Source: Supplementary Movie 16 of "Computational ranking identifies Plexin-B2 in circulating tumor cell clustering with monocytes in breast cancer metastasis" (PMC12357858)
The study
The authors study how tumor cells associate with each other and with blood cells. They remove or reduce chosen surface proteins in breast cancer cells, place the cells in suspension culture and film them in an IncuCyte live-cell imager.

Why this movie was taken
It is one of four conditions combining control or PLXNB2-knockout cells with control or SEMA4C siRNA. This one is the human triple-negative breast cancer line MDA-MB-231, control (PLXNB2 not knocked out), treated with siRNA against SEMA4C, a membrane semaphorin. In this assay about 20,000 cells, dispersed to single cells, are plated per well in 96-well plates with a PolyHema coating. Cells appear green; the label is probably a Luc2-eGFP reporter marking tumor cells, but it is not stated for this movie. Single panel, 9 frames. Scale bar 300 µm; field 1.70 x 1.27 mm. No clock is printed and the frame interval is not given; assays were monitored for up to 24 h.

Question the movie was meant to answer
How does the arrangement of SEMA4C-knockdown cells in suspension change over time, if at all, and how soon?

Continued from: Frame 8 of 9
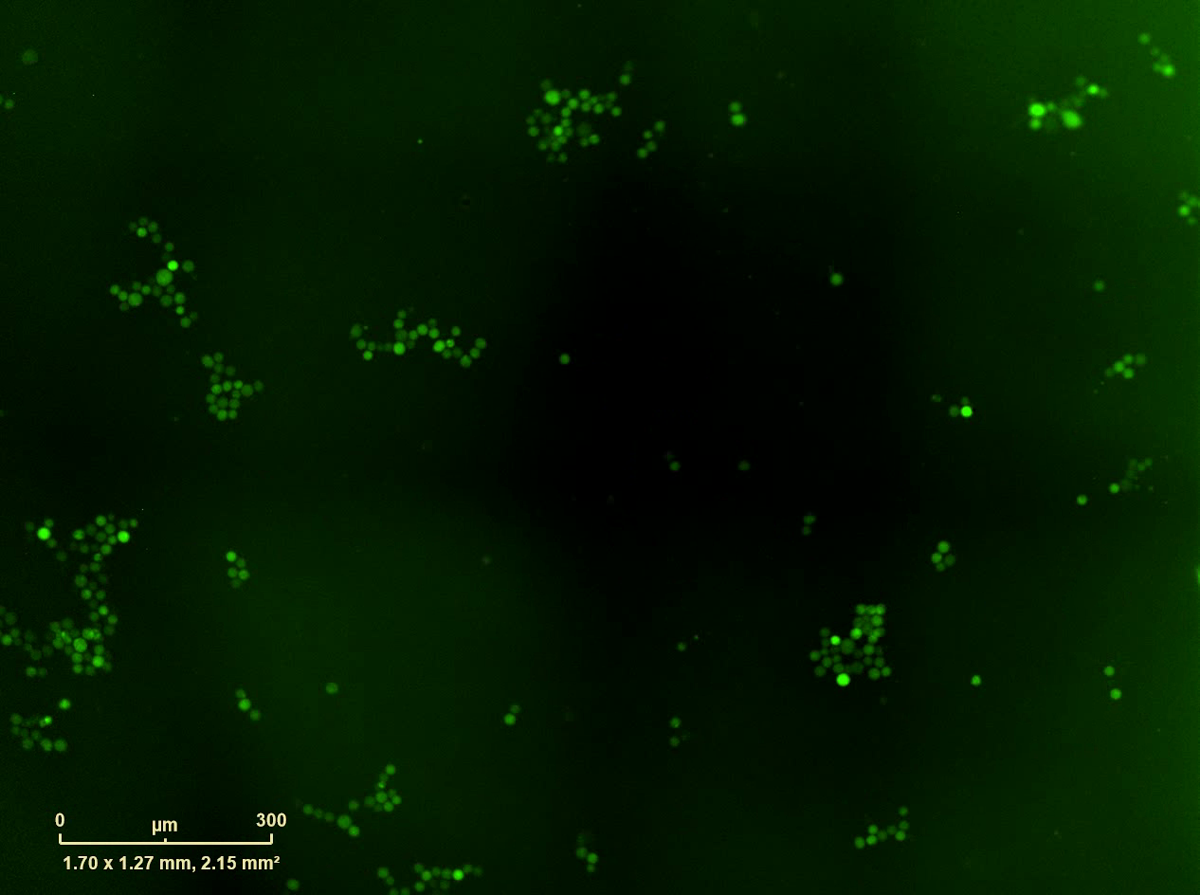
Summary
PolyHema denies these MDA-MB-231 cells a substrate, so their groups depend on cell–cell adhesion. Cells appear to be brought together by settling and flow, then held by contacts whose molecules are not visible here. The ninth frame repeats the eighth, so there are eight time points. No clock is given; a similar MDA-MB-231 assay was imaged every 2 h (PMC8358026), and spreading the movie over up to 24 h would give about 3 h, but the interval here is a guess.

In frame 1 nearly half the cells are single, though an open string of about 30 already lies right of centre. By frame 2 islands of about 10–35 cells have formed, the largest from that string. In frames 3–4 groups mainly repack, and the right-of-centre island turns as a unit. From frame 5 growth comes largely from whole groups joining, producing an aggregate of about 60 cells at lower left. Clusters then travel up to about 300 µm intact and some merge, while a small right-hand cluster splits by frame 7. Part of the movement from frame 6 to 7 is a shift of the whole imaged field by roughly 70–85 µm. By frame 8 only about one cell in eight in view is single. Cells stay round in loose, mostly one-cell-thick aggregates, with no compaction.

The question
SEMA4C-siRNA cells do change arrangement, and by frame 2. The share of single cells falls from about 47% to 37% in frame 2 and 12% in frame 8, while the share in groups of ten or more rises from about 3% to 40%. These are approximate, because cells in view halve from about 580 to 280, largely through drift. Rotation and transport without scattering show real cohesion, although the split shows that some contacts fail. The actual onset in hours is unknown.

The companion movies place this condition between two extremes. Control-siRNA cells with PLXNB2 reach islands of well over 100 cells, with about 80% in groups of ten or more, but that field began with nearly twice as many cells. PLXNB2-knockout cells, with or without SEMA4C siRNA, stay largely scattered: about 30% remain single and no more than 7% reach groups of ten. One of those fields began with more cells than this one, so density alone does not explain the difference. This fits SEMA4C knockdown limiting cluster size without reproducing receptor loss. One field per condition cannot prove it, and residual SEMA4C is unmeasured, so SEMA4C is not shown to be dispensable.

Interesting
First, aggregates stay ragged and uncompacted, although some islands repack and one folded knot probably stacks. MDA-MB-231 cells lack classical cadherins and aggregate more when given E- or P-cadherin (PMC2656544), so they probably stick faster than they rearrange. I am confident of the shape, less so of the cause. The control islands also stay loose, so reduced SEMA4C is not needed to explain it. Imaging F-actin and phospho-myosin, or expressing E-cadherin here, would test it.

Second, movement differs between conditions. Here and in the control, groups wander and merge, whereas most knockout cells stay put once the field shift is removed. Knockout cells may hold the well bottom more, or those wells may simply have less flow. The right-of-centre island turns clockwise by frame 3 and counterclockwise from frame 6 to 8, which favours outside forces over self-driven rotation. Confidence is low to moderate; tracer beads in each well would separate flow from cell behaviour.

Third, contact strength looks uneven: narrow chains survive transport, yet the bright cell in the small right-hand cluster leaves with two companions. Unequal knockdown could explain this, but so could local flow or a plate disturbance around the field shift. Confidence is low. Staining SEMA4C after filming, or measuring detachment under defined shear, would separate these.

